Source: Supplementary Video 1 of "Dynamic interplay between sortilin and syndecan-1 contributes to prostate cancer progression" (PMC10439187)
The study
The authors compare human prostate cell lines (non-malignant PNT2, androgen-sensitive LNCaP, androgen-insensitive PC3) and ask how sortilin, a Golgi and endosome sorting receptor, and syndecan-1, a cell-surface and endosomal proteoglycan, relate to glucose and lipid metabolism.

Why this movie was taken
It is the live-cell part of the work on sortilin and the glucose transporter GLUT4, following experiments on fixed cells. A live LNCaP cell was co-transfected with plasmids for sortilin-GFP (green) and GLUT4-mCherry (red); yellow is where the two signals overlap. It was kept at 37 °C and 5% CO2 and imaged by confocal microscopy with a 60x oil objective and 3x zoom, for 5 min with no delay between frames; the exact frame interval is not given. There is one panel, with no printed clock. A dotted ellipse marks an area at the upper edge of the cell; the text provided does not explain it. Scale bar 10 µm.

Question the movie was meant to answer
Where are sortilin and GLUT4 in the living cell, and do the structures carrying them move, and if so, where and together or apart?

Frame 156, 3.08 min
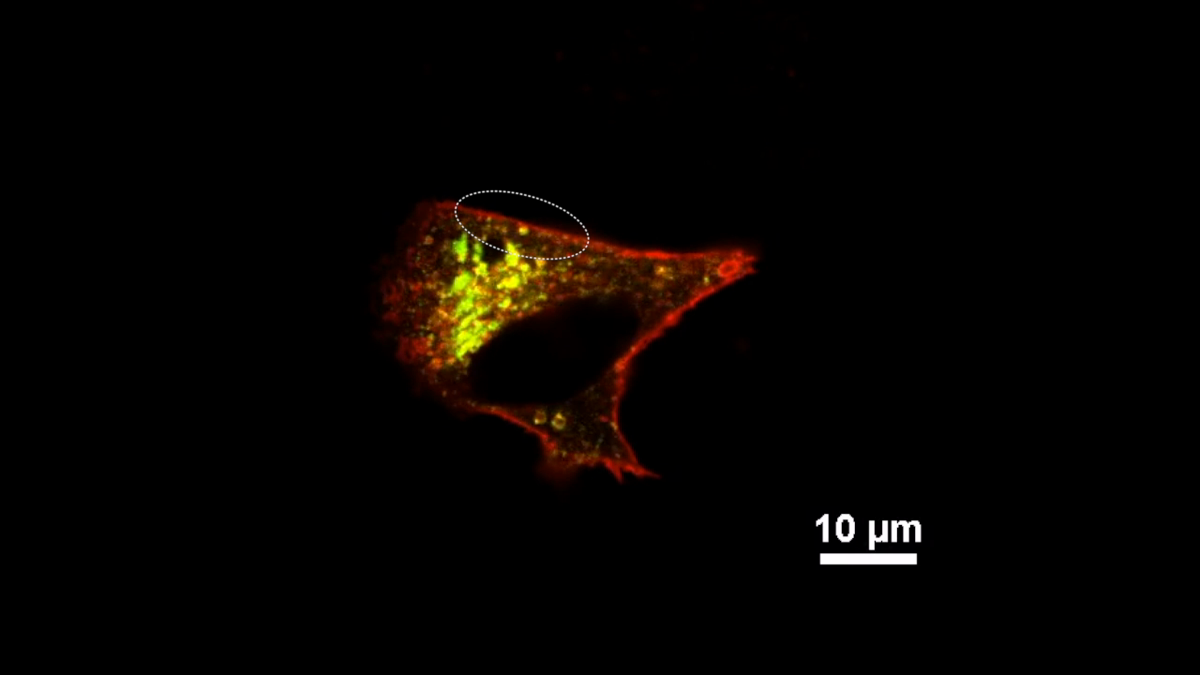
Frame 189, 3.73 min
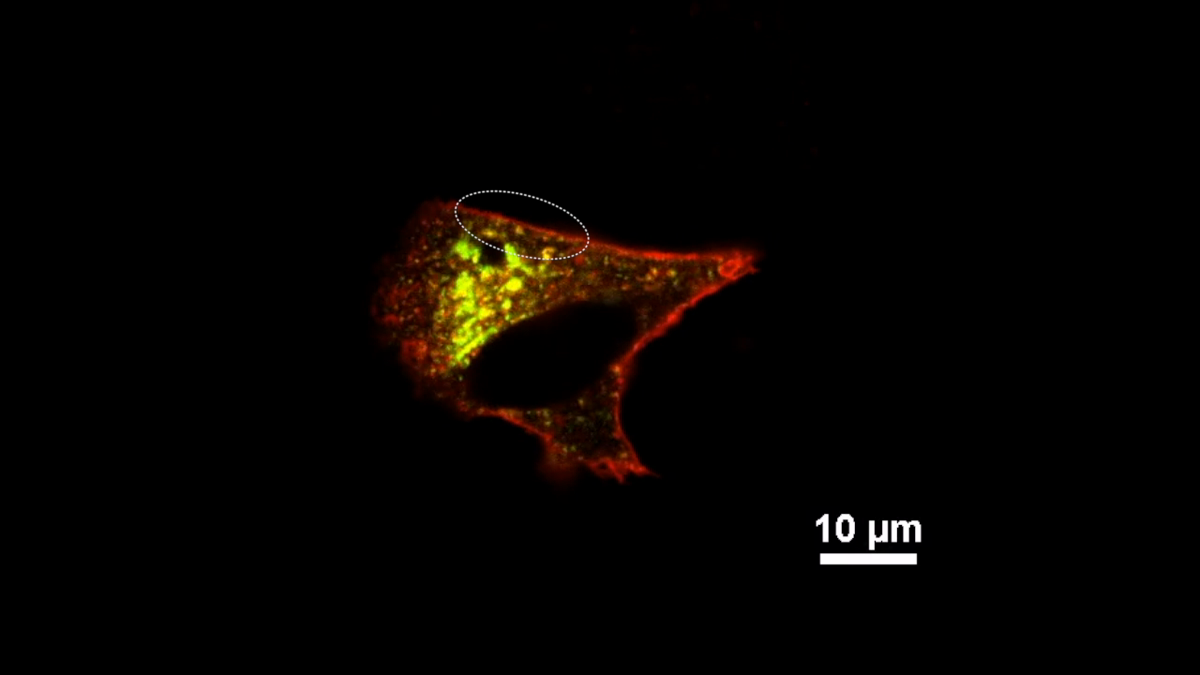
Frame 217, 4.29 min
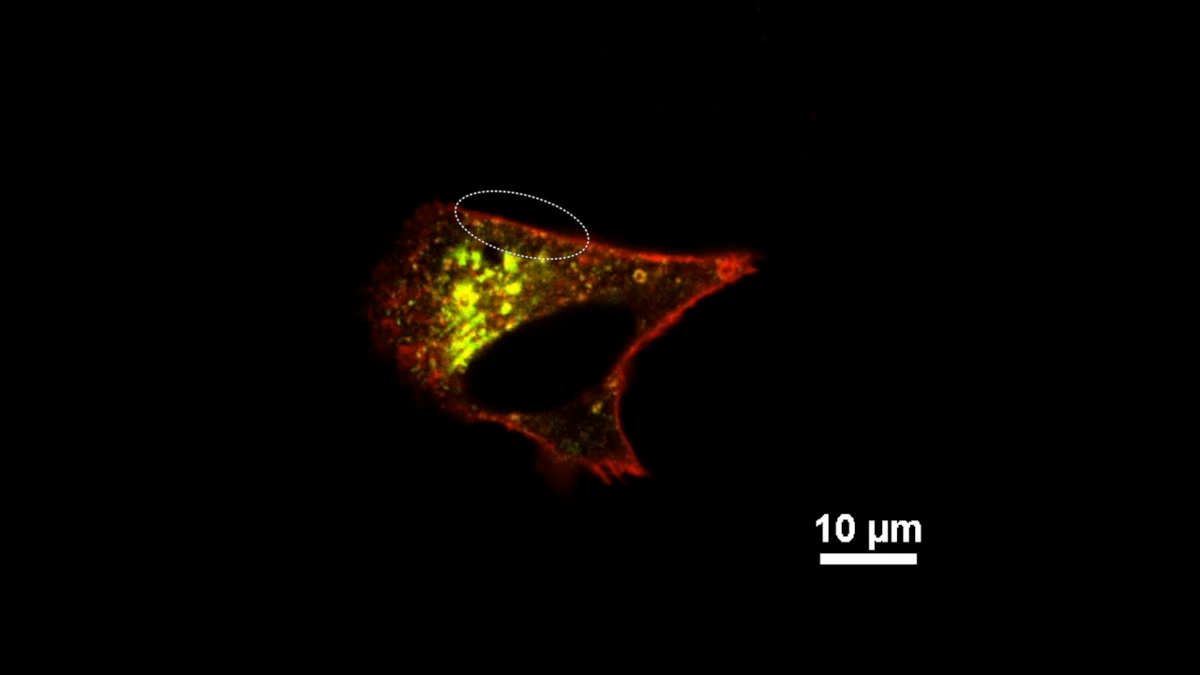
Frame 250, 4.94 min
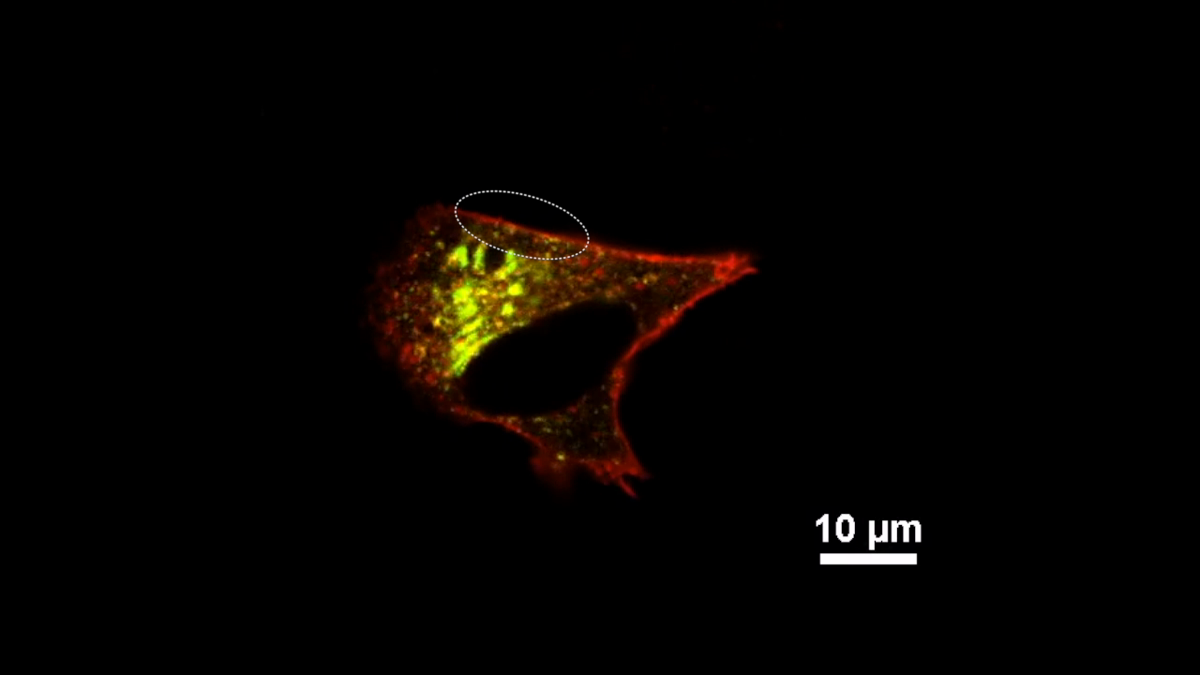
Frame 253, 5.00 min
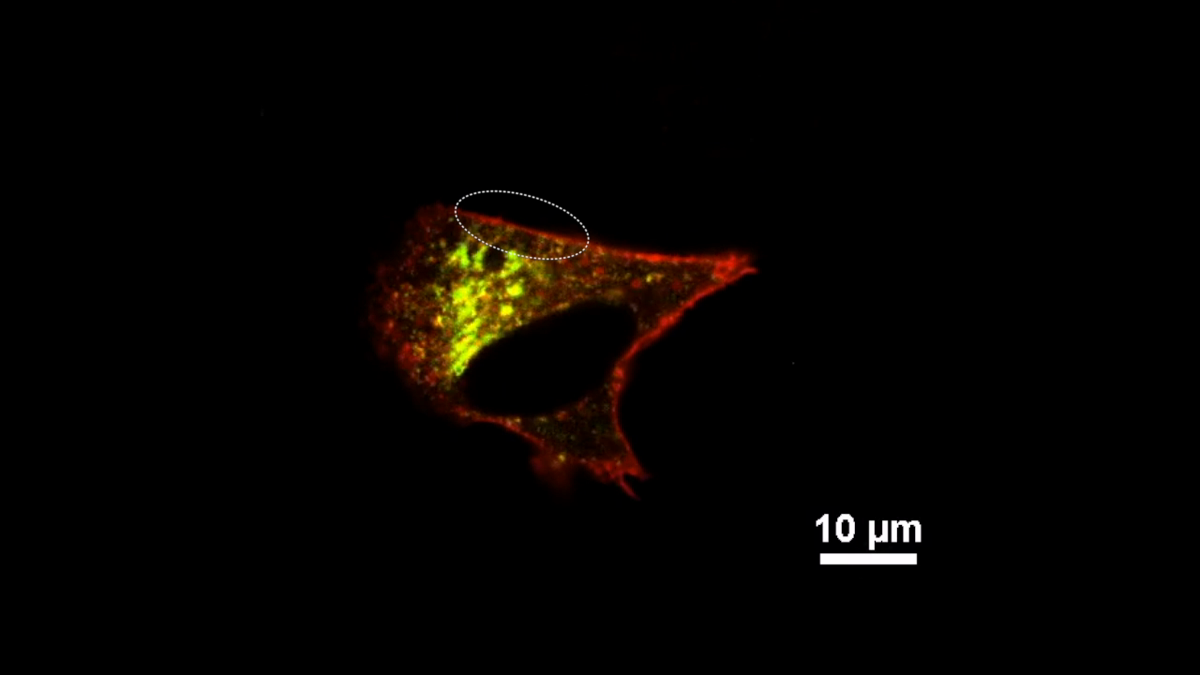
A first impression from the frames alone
A shared sortilin-GLUT4 ring holds at the membrane for about a minute, then only GLUT4-rich patches remain there. Frames: a ring about 1 µm across carrying GLUT4 and some sortilin sits against the membrane from about 3.87 to 4.86 min. A GLUT4-rich patch lies between ring and membrane from about 4.72 min. At 4.94-5.00 min the ring outline is gone and GLUT4-rich, sortilin-poor patches remain. Knowledge: GLUT4 works at the surface, and sortilin is mostly retained in Golgi and endosomes. Inference: if this is delivery, the carrier released GLUT4 while sortilin was held back or quickly retrieved, which would explain why only GLUT4 lines the surface. Against this, the patches do not visibly spread. The ring also sits in a narrow gap between nucleus and membrane, so it may be physically trapped rather than docked.

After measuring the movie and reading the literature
Paused vesicle disappears; GLUT4 spots were there before
In one cell, a vesicle carrying both GLUT4 and its sorting receptor lingers near the cell edge for about a minute and then disappears, but similar GLUT4-only spots were already there before it came, so the movie does not show that it delivered GLUT4.

First, the limits: this is one ring in one cell, with no z-stack, no surface-exposure tag and no second movie. Delivery can be judged only by what one slice shows.

Cells keep much of their GLUT4 in internal membranes, and sortilin helps sort it there. The first reader saw a ring with both proteins pause at the edge of an LNCaP cell, vanish and leave GLUT4-only patches, and suggested delivery with sortilin held back.

The ring is real. Among 71 distinct images, about 4 s apart, it is present in 15 (frames 196-246) and gone at 250. Sortilin signal above membrane colour goes from 1167 to 4267 and back to 832. It does not sit still, and steps inward at 217-224.

The patches are not shown to be its product. Spots of ordinary membrane colour are present at this neck in 17 of 18 images before the ring, and in all 3 images when it steps aside. They do not all lie in exactly the same place: only 5 of the 18 are level with the final upper patch.

The ring does not change its mix of the two proteins either. In its half facing the cell interior, where membrane signal does not intrude, the ratio stays 0.39-0.52 across all 15 images, and both colours fall at the end. Total red along the neck shows no lasting gain, although that strip includes the ring, and the membrane above and below is unchanged or dimmer.

Some evidence goes the other way. The upper patch brightens from about 120 at 217-224 to 146-170 at 246-253. This matches its level at some times before the ring (94-161), but the spot at 246 is brighter than any earlier one, in an image where ring and patch overlap. Green also falls a little more than red at 246. So release of some GLUT4 is unsupported, not excluded.

I inspected two other rings, away from this membrane. Both vanished just as fast, with red-only bodies nearby. That is too few for a rule, but it shows that a ring can disappear without a visible target membrane. No whole-image focus jump is evident.

The best account is an endosome-like ring that paused in a narrow gap and left the plane or changed shape; the exit is inferred. Docked or trapped cannot be told.

The paper reports joint vesicle traffic to the membrane and a still of another cell, not this ring. GLUT4 clusters retained at fusion sites are known in fat cells, and sortilin is itself reported to reach the surface with insulin. The pause stands as an observation; the delivery story does not.

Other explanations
1. Fusion or partial release of GLUT4 with sortilin held back: ~7%. For: late patch brightening and slightly faster green loss at 246. Against: spots pre-date the ring, no lasting local gain, stable ring composition. Not excluded: 4.2 s sampling and membrane outside the slice.
2. Ring broke or tubulated inside the cell: ~10%. For: the upper-arm ring opens into a C at 242 with smaller yellow pieces later. Against: no pieces seen at the neck.
3. A GLUT4-only body or a shift of membrane made the late patch brighter: ~10% as the main cause of the patch; it can also go with the best explanation. For: mobile red-only bodies in the extension. Against: none was tracked into this spot.
4. Global focus jump, bleaching, saturation, duplicate frames: ~3%. No step in regional correlation or nuclear area, a small drop in Golgi fine detail at 250; no saturation at the neck. A slow or local shift in depth is part of the best explanation.
Docked versus trapped: cannot be told.

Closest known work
Nearest: PMC10600063 (opened), review: GLUT4 retained in clusters at fusion sites, which is the form the first reader's idea would take. Same: possible GLUT4 patches at the surface. Differs: adipocytes, TIRF, no sortilin separation. Left as new here: nothing established; only an undescribed one-minute pause of one ring.
PMC10439187 (opened): same movie, joint traffic only. PMC4510850 (opened): sortilin-positive vesicles supply surface GLUT4 and sortilin itself translocates with insulin; fixed proximity assay in 3T3-L1, GLUT4 in HeLa. PMC9010770 (opened): sortilin restrains GLUT4, which after insulin joins endosomes; no ring at membrane. PMC4217495 (opened): persistent/kiss-and-run release of other receptors in neurons. PMC5824963 (opened): review of sortilin in sorting GLUT4. PMC11762852 (opened): same group, GLUT4 and sortilin in prostate cell bridges. PMC7060922 (not opened, abstract only): GLUT4 in HeLa.

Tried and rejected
Global focus jump: no clear step. Local GLUT4 gain: none in boxes or strip, but one fixed point brightens. Whole-disc colour timing: mixed because the membrane lies in the disc; replaced by the cytosol-facing half. Positive control: the same measure finds the ring's arrival (sortilin excess x3.7). Automatic tracks of the two other rings jump between objects, so the picture strips are used for those, by eye. My earlier wording that the patches are a membrane fold is untested and withdrawn, as is 'common sight' for a ring with a red body (2 cases only).

